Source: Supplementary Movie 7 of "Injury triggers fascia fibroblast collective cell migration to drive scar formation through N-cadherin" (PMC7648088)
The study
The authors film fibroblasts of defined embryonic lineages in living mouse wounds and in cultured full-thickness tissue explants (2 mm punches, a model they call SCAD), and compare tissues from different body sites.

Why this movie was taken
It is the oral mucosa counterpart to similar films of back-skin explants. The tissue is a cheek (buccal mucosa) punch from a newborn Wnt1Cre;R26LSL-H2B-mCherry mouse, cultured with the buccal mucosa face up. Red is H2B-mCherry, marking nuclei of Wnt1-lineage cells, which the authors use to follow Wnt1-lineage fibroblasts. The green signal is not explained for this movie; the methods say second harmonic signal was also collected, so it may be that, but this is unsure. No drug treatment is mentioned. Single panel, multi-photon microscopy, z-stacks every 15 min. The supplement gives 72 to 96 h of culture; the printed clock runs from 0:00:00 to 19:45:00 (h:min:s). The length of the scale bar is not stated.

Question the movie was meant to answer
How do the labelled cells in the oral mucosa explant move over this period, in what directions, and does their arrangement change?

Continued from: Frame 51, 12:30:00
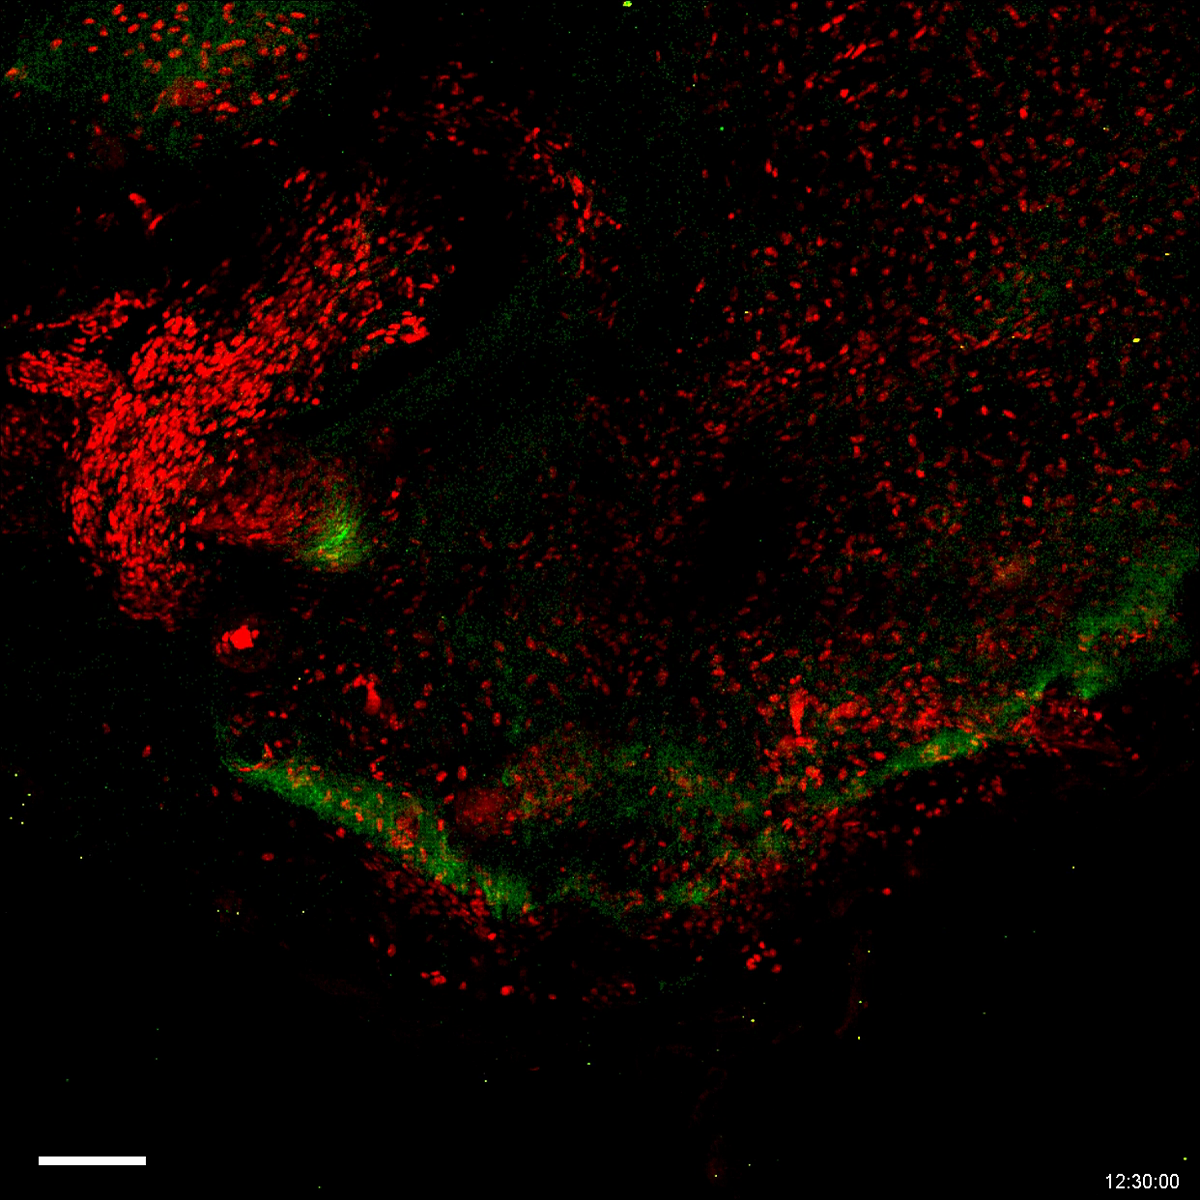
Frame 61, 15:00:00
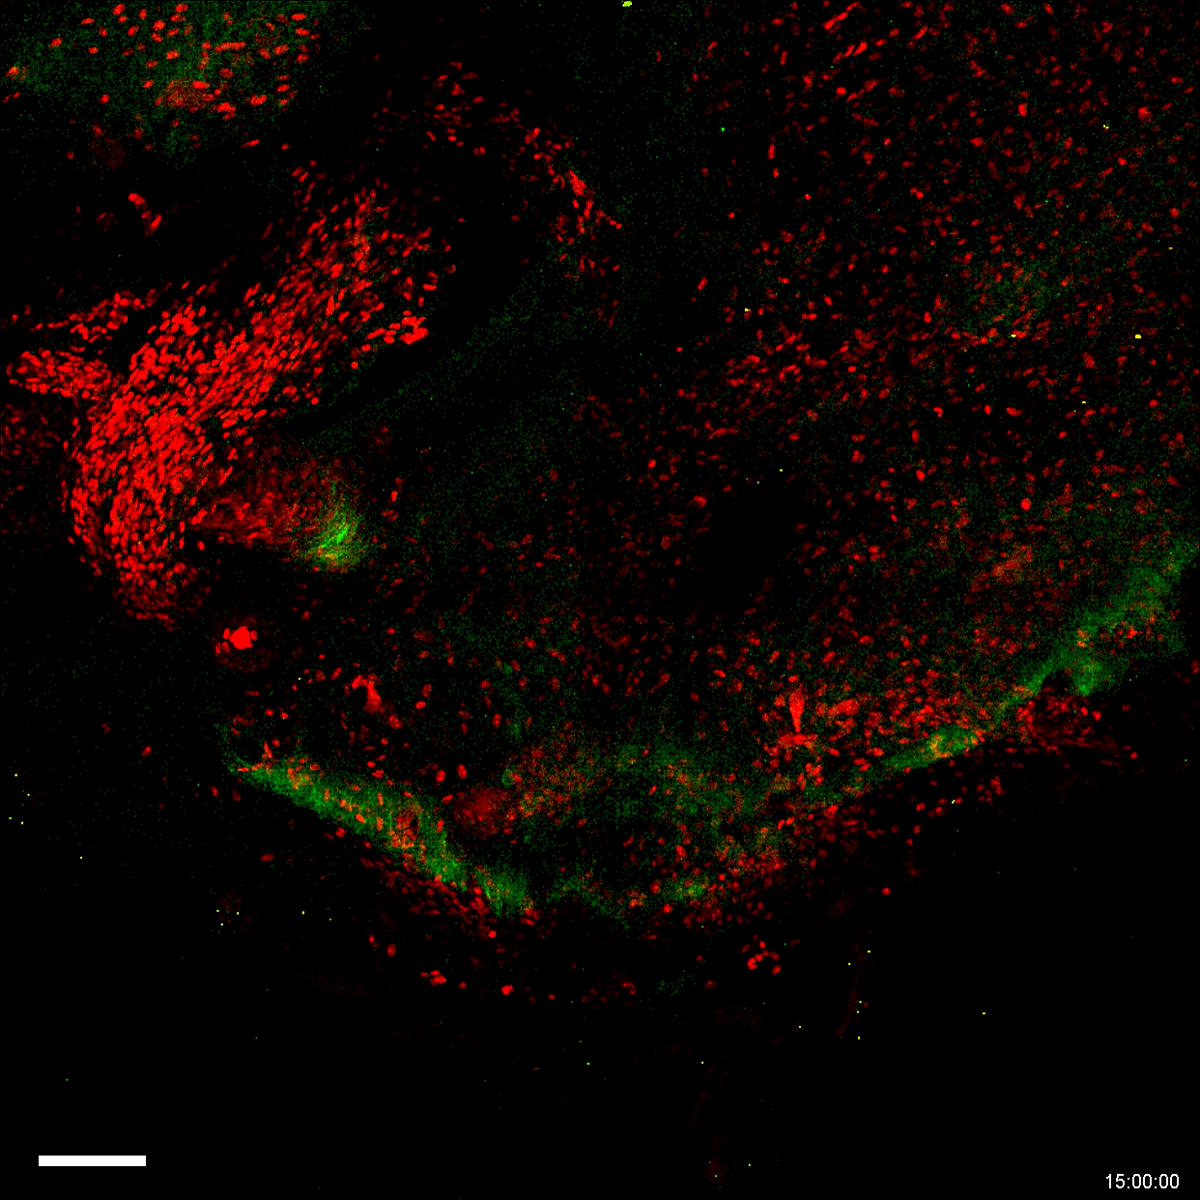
The Wnt1-lineage cells divide into a still side and a slowly deforming side at fifteen hours. In the dense bundle, nuclei make small shifts within a stable alignment, and the cluster facing the dark gap keeps its place. The cells are neither leaving the bundle nor bridging the gap, which fits continued restraint by neighbours and matrix.

Along the far marginal band, nuclei shift inward by a further quarter to a third of a nuclear length, a little less than in the previous interval, for a total of about two. The band has moved about one and a half. In the stretch of this band nearest the other one, the second signal has lost over a third of its initial strength, while labelled nuclei between the two bands become more conspicuous. The near band has not faded, so this is a local change: another depth coming into view, or matrix loss. Counts of nuclei there do not rise, which argues against an influx.

The unlabelled area in the open network keeps shifting toward the far margin without filling. Counts in the strip between them show no clear lasting rise, so marked expansion by division is unlikely, although individual mitoses could be missed at this scale.

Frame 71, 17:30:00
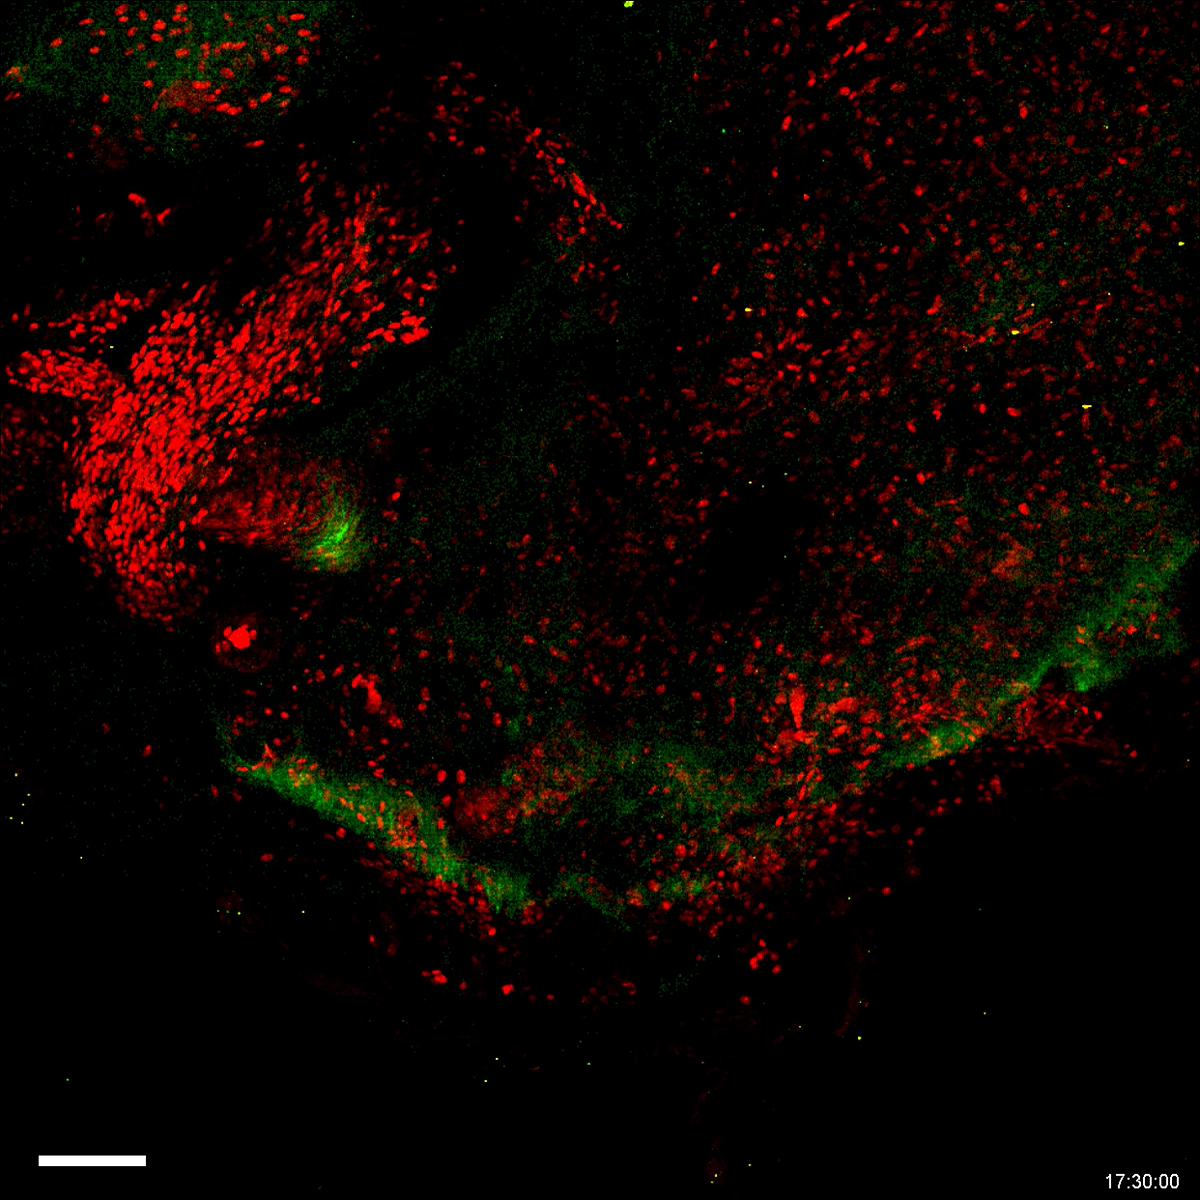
The Wnt1-lineage cells make only small local adjustments between fifteen and seventeen and a half hours, and no group of them sets off on its own. In the dense bundle, nuclei tilt and shift slightly within an unchanged curve, and the cluster facing the dark gap stays at its edge. The knot of second signal beside the bundle gives a useful mechanical check. If it is collagen linked to these cells, sustained pulling should draw it toward them, yet its spacing from the bundle holds. Its signal is now almost twice its starting strength, from a change of depth or from fibres becoming denser or better aligned, which this film cannot separate.

Along the far marginal band, nuclei continue inward by about a quarter of a nuclear length, still sharing a heading, and the band follows. Its second signal keeps fading in the stretch toward the near band. In the open network, the drift toward the interior has almost stopped, and the unlabelled area remains unfilled. Traction on this side is therefore either declining or meeting resistance, or relaxation is nearing its end. Nuclei alone cannot show whether the cells are signalling or remodelling matrix in place.

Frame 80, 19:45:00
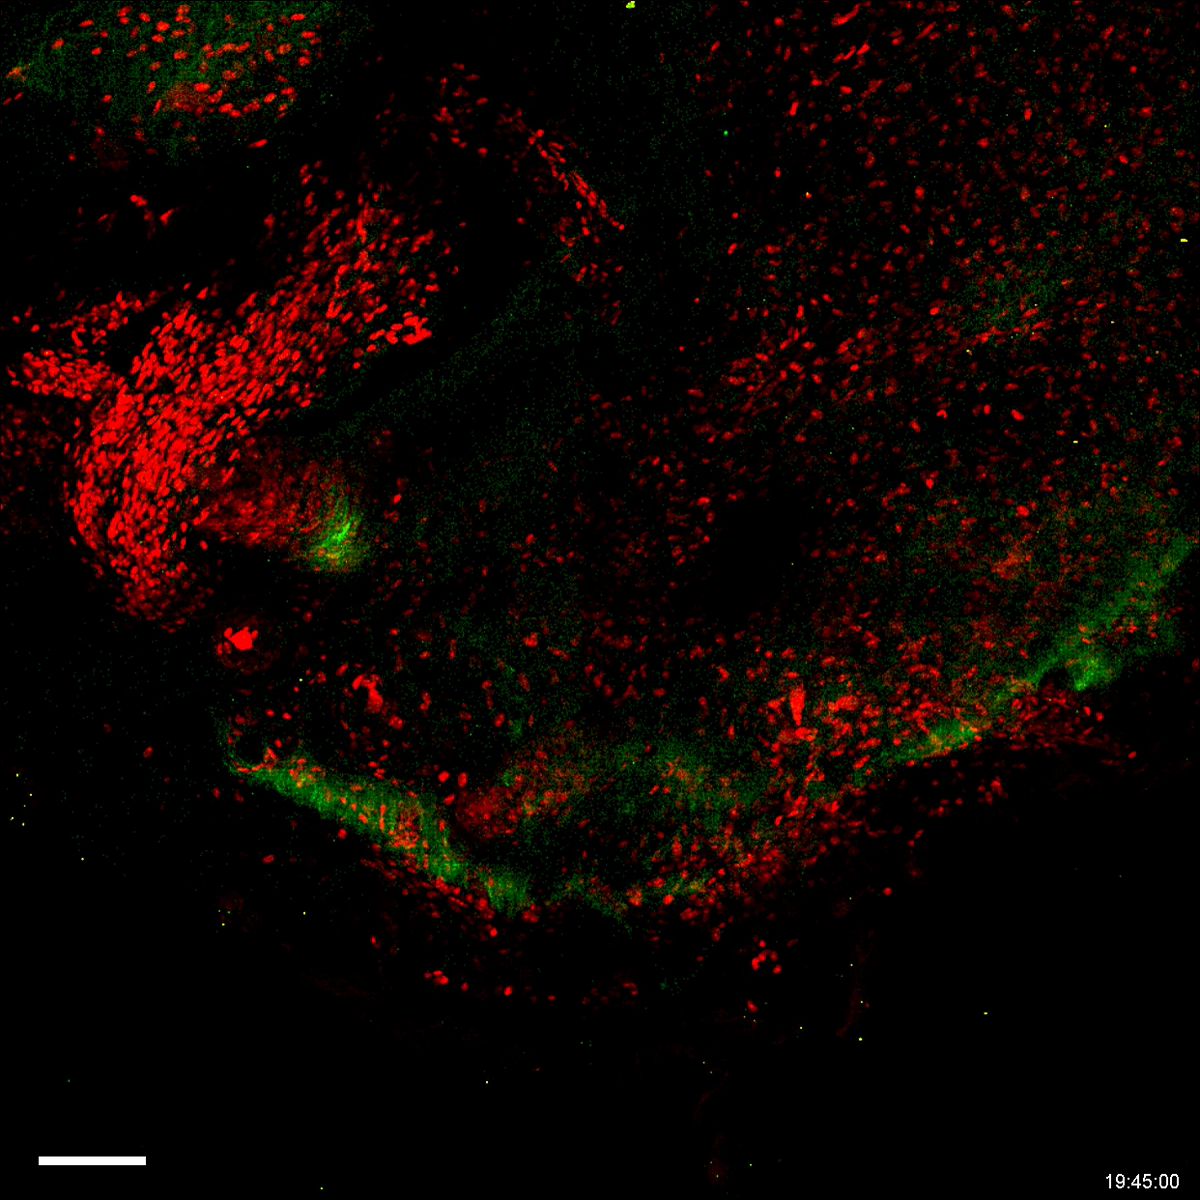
The Wnt1-lineage cells end the film with small local adjustments, and the inward displacement of the far margin has slowed. Over this last interval its nuclei gain only about 0.1 to 0.2 nuclear lengths, apart from a tiny shift of the whole field. Nuclei in the dense bundle keep their order and its curve, the knot of second signal holds its place, and the cluster facing the dark gap stays at its edge. The unlabelled area stays unfilled.

Over nearly twenty hours these oral cells show no swarming, but their arrangement is not wholly fixed. Nuclei beside the far marginal band finish about two to two and a half nuclear lengths farther inward, the band nearly two, and its outer end has changed from kinked to straight, while the bundle and near band move less than one. Cells and band moving together point to slow deformation of one side, with traction, relaxation and changing depth all possible causes. Within the network, individual cells mostly stay with their neighbours. Firm anchorage, weak traction, a missing migratory programme or sluggish culture could each explain that. Because filming began around three days after cutting, a simple delay in starting to respond is a less likely explanation.

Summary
Neural crest-derived (Wnt1-lineage) fibroblasts, whose nuclei H2B-mCherry reports, normally build and maintain the connective tissue beneath cheek epithelium. Punching releases tissue tension, and cells can respond by crawling, dividing or pulling on matrix; filming begins about three days later. At 0:00 the labelled nuclei formed a dense aligned bundle, an open network and groups along marginal bands of possible collagen. Throughout, the bundle kept its curve, and the knot of second signal beside it and the nearest marginal band moved by less than a nuclear length, so this side was mechanically stable.

The opposite side deformed slowly from the first hours. Nuclei beside the far marginal band shifted inward by about a third of a nuclear length every two and a half hours, faster around 10:00 and slower after 17:30, and finished two to two and a half lengths from their starting places. The band moved nearly two and its kinked outer end straightened. Much of the open network above it drifted the same way, while nuclei beside the unlabelled area, and that area itself, shifted toward the band, mainly after 10:00. This probably reflects deformation or mild compaction, although tilt could contribute: nuclei dimmed on this side and brightened on the bundle side.

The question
The movie largely answers it. Single cells move little: in the open network the median shift is about 0.3 nuclear lengths per two and a half hours, and about one in ten moves more than one length relative to its neighbours in five hours. In the companion back-skin film, measured in the same way, nuclei move about four times as far and neighbours share headings far more strongly. No group of oral cells visibly migrates across the explant. A review likewise reports no swarming of oral mucosal fibroblasts after wounding [PMC10461395], and another reports little N-cadherin in oral explants [PMC8350526]. The bundle's arrangement persists, but the far margin is displaced as cells and band together. Counts show no clear lasting gain of nuclei in the strip beside it. Active pulling, passive relaxation and change of depth remain unseparated.

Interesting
The far marginal band moves inward while the near band stays almost in place, and loose cells just outside it barely move. Local traction or relaxation after cutting could deform one side. I am confident of the displacement but unsure of its cause. Volumetric tracking of matrix and nuclei, with and without blebbistatin, would test it.

The second signal changes in opposite directions: in the stretch of the far band toward the near one it falls steadily to about half, while in the knot beside the bundle it nearly doubles and in the near band it holds. Between the bands labelled nuclei become more conspicuous but not more numerous. Changing depth fits this well; local matrix remodelling is possible, with low confidence. Confirmed second-harmonic stacks, collagen staining and protease inhibition would help.

The bundle keeps its borders while the opposite margin changes, so it may be a mechanically separate compartment, such as a nerve or a sheathed connective-tissue fold. The persistence is clear, but its identity is a guess. Staining for Sox10, PDGFRα and laminin would distinguish Schwann cells, fibroblasts and a sheath, and laser cutting its border would test restraint.

